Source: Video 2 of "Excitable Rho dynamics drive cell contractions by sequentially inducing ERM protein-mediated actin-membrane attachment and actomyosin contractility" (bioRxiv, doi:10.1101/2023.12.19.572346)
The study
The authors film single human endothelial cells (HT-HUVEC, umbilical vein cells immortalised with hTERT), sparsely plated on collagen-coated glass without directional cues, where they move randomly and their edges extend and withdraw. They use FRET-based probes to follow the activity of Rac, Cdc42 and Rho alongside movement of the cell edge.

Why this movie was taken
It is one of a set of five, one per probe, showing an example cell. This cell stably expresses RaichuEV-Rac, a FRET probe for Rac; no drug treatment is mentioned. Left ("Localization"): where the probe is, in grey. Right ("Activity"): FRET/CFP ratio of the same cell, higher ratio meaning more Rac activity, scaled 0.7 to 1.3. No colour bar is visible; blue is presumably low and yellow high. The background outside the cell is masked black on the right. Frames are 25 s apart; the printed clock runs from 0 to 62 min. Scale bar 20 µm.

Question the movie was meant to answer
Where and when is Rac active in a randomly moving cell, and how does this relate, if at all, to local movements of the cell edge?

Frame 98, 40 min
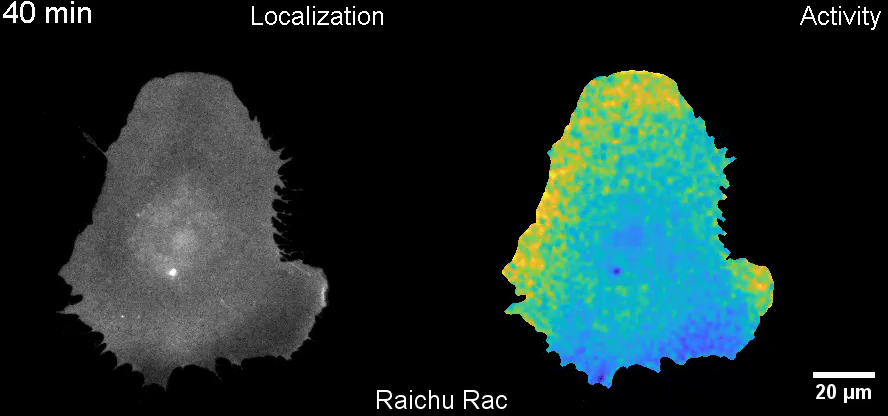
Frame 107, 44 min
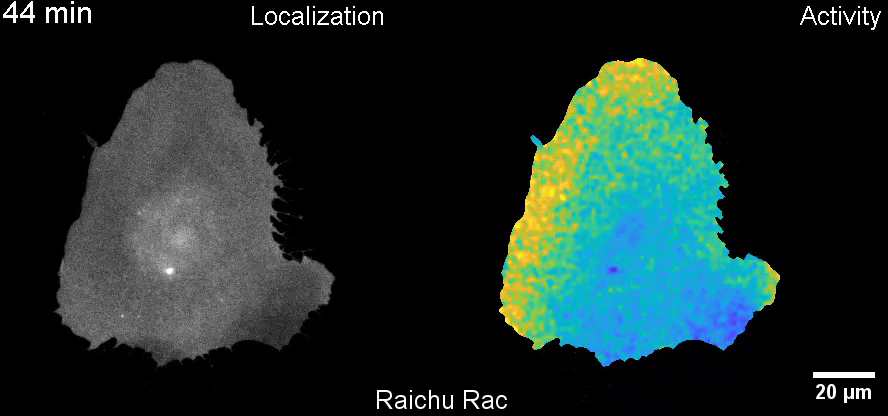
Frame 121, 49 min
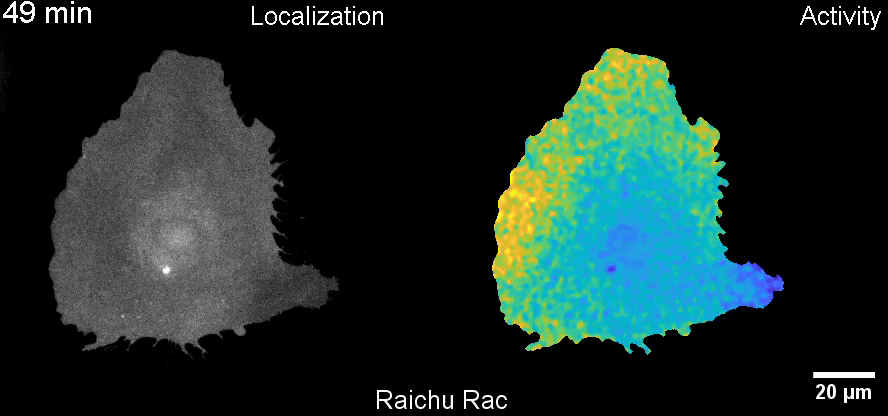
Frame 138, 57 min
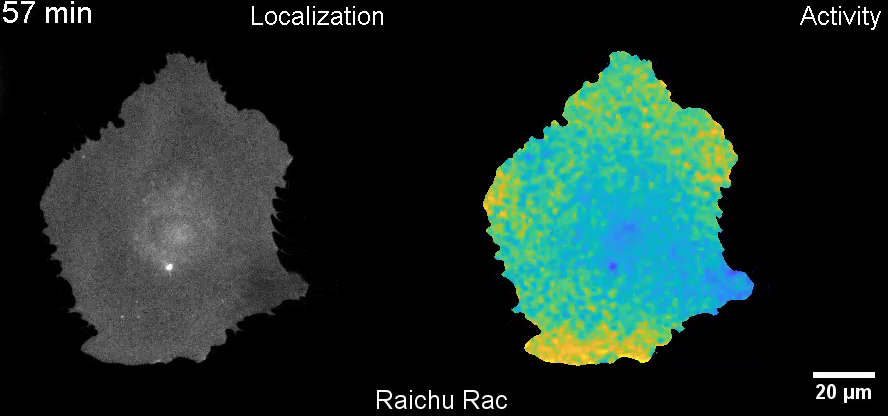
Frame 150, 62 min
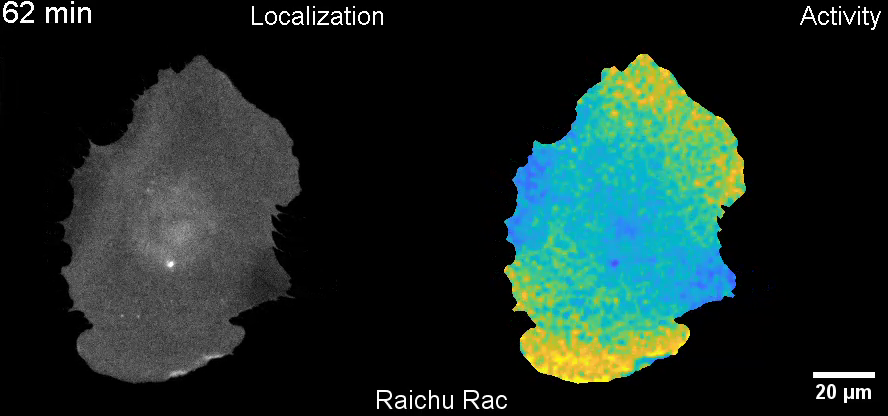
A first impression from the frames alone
A small Rac-high tab persists where the next tail-side front will ignite. Seen: at 47-51 min, while the margin around it is low or intermediate and not advancing, a tab and short rim at this corner stay Rac-high. The 8-10 µm advance from about 53 min starts beside it and spreads toward the tail. The notes date the rim to 52 min, so local activity seems to lead the front by several minutes. Inference: the tab could be an adhesion-held seed that keeps GEFs locally. Ratio is less certain in so thin a structure.

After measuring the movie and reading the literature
Rac-high corner beside the next advancing front
In one event in one cell, a small corner of the cell edge did keep high Rac activity before a new front advanced beside it, but the corner was in contact with an older Rac-active front, and where the new front actually advanced Rac rose within about a minute of the edge starting to move.

No cause can be tested here: one event in one Rac cell, with no adhesion, GEF or Rho signal and no second Rac movie.

What is seen: a small tab at the lower-left corner keeps a high Rac ratio (about 1.08-1.13) from about frame 103, earlier than the first reader said, while other tabs on the same margin stay low until frame 127. A high patch is there in 27 of 27 frames. It is not dim, the zone is several micrometres deep, and protruding tips in this cell read lower than other edge, so a thin-edge error is unlikely.

The tab is not a lone spot. At moderate thresholds it is joined to the older left-hand Rac-high front in 16 of 16 frames from 103 to 118, against 0 of 16 for other tabs. But at a stricter threshold only about half of these frames show the link, and after frame 119 the tab mostly stands alone. "Flank of an older front that persisted" fits; "one unbroken front" claims too much.

Does Rac lead the new front? By several minutes only at the corner (3 adjacent columns, median 6.2 min). Where most of the advance happens, the median is -0.4 min over 10 columns, and further along -1.2 min with Rac later in 10 of 10. Other thresholds move the main-site figure between +1.2 and -1.5 min, so the sign is unsettled there, but a lead of several minutes is not found. Cross-correlation puts Rac 0.8 min behind, in line with the paper's 25-50 s. The spread is stepwise, two blocks about 3 min apart, and the tab itself is not the first part to move fast.

Are Rac-high tabs good predictors? In this cell quiet edge with high Rac advances more often (59% v 25%), though a quarter to a third of such points retract. Tabs do no better than other edge (AUC 0.70 v 0.74), and neighbouring ratio does as well. Rac-high neighbours were no commoner at onsets than elsewhere. Three other Rac-high tongues later lost Rac and shrank, after growing while high. The Cdc42 movie showed no such prediction.

So the corner is real, but its role as a seed is untested and not supported. Rac staying on at a stalled edge is known in stimulated fibroblasts, and a 20-30 s Rac rise before protrusion is known. What is left as new is one corner, once. A fair test would follow many corners left by fading fronts, with paxillin, and count those that restart against those that do not.

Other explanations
1. Adhesion-held Rac seed (the reader's), about 0.1. For: high corner precedes and adjoins the new front; it stays high after the link is lost; x 559-565, next to it, is first of the main site to pass 0.5 um/min (frame 122). Against: the tab columns themselves pass 0.5 um/min later, x 535-553 at frames 124-133; tabs predict no better than other edge (AUC 0.70 v 0.74 for all stationary edge; 0.68 v 0.73). The needed test, paxillin or beta-PIX imaging, cannot be run.
2. General Rac-motion coupling with persistence; overlaps the best explanation. Of stationary edge points in this one cell, those at 1.10-1.15 advance >2 um in 8 min in 59% (n 517) v 25% at 1.00-1.05 (n 1905). Against a simple rule: not monotonic (50% above 1.15, n 94), and 26-33% of points above 1.10 retract >2 um. 23 tab episodes: Spearman 0.51, p 0.014; neighbouring edge 0.52. The highest tab episode (1.084) retracted 4.9 um. Points are heavily correlated.
3. Thin-edge, registration or sequential-channel artefact, about 0.05. Tips average 0.036 below all edge and neighbouring tabs are low. No binding-dead Rac control is shown. FRET and CFP were taken sequentially for at least the rapamycin series, so timing within one frame is unsafe.
4. Fall in contractility or Rho frees the bottom margin and Rac follows, about 0.25. Retraction slows first and Rac lags; not testable without Rho in the same cell.
Reader's refutation case: three other Rac-high tongues or tips (3 of 3 chosen by eye) later lost Rac and area: 1.13 to 0.82, 1.18 to 0.73, 1.09 to 0.80. But all three were growing while Rac-high, so they count against a lasting seed, not against Rac-motion coupling.

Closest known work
Nearest opened: source preprint 10.1101/2023.12.19.572346: same probe, cells and movie; Rac-velocity coupling, Rac lagging, diagonal bands. Left as new: only the single corner that stays Rac-high for minutes before motion.
PMC4766498 (opened, Results part): Rac1 rises immediately on protrusion and stays ON at the edge during stalling after PDGF; similar for Y-27632. Nearest precedent for Rac-high edge that is not advancing; differs: stimulated fibroblasts, no restart from a corner.
PMC8942371 (opened, passages): Rac1-GTP high 20-30 s before protrusion initiation; same order as a short lead, seconds not minutes.
PMC10724141 (opened, passages): Rac enriched in protrusions with about 0 s delay in A431 cells.
Not opened, abstracts only: PMC7380942 (propagating Rho/Rac waves), PMC6930425 (paxillin-GIT1-PIX and local Rac).

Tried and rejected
Rejected: thin-edge artefact, saturation, tabs as special predictors. Weakened by test: full continuity with the old front (threshold-dependent) and smooth sideways spread (two blocks). Inconclusive: onset-triggered average, 6 clusters, ratio 1.048 at -7.9 min, 1.065 at onset, 1.10 at +2.9 min; Rac-high neighbours no commoner at onsets (50%) than at stationary edge (56%), against sideways seeding as a general rule. Failed: a check printed nothing (rerun as), a check output cut off, rim speed in a check a coding fault (replaced by). Ratios come from display colours with a palette rebuilt from memory, so absolute values are approximate.

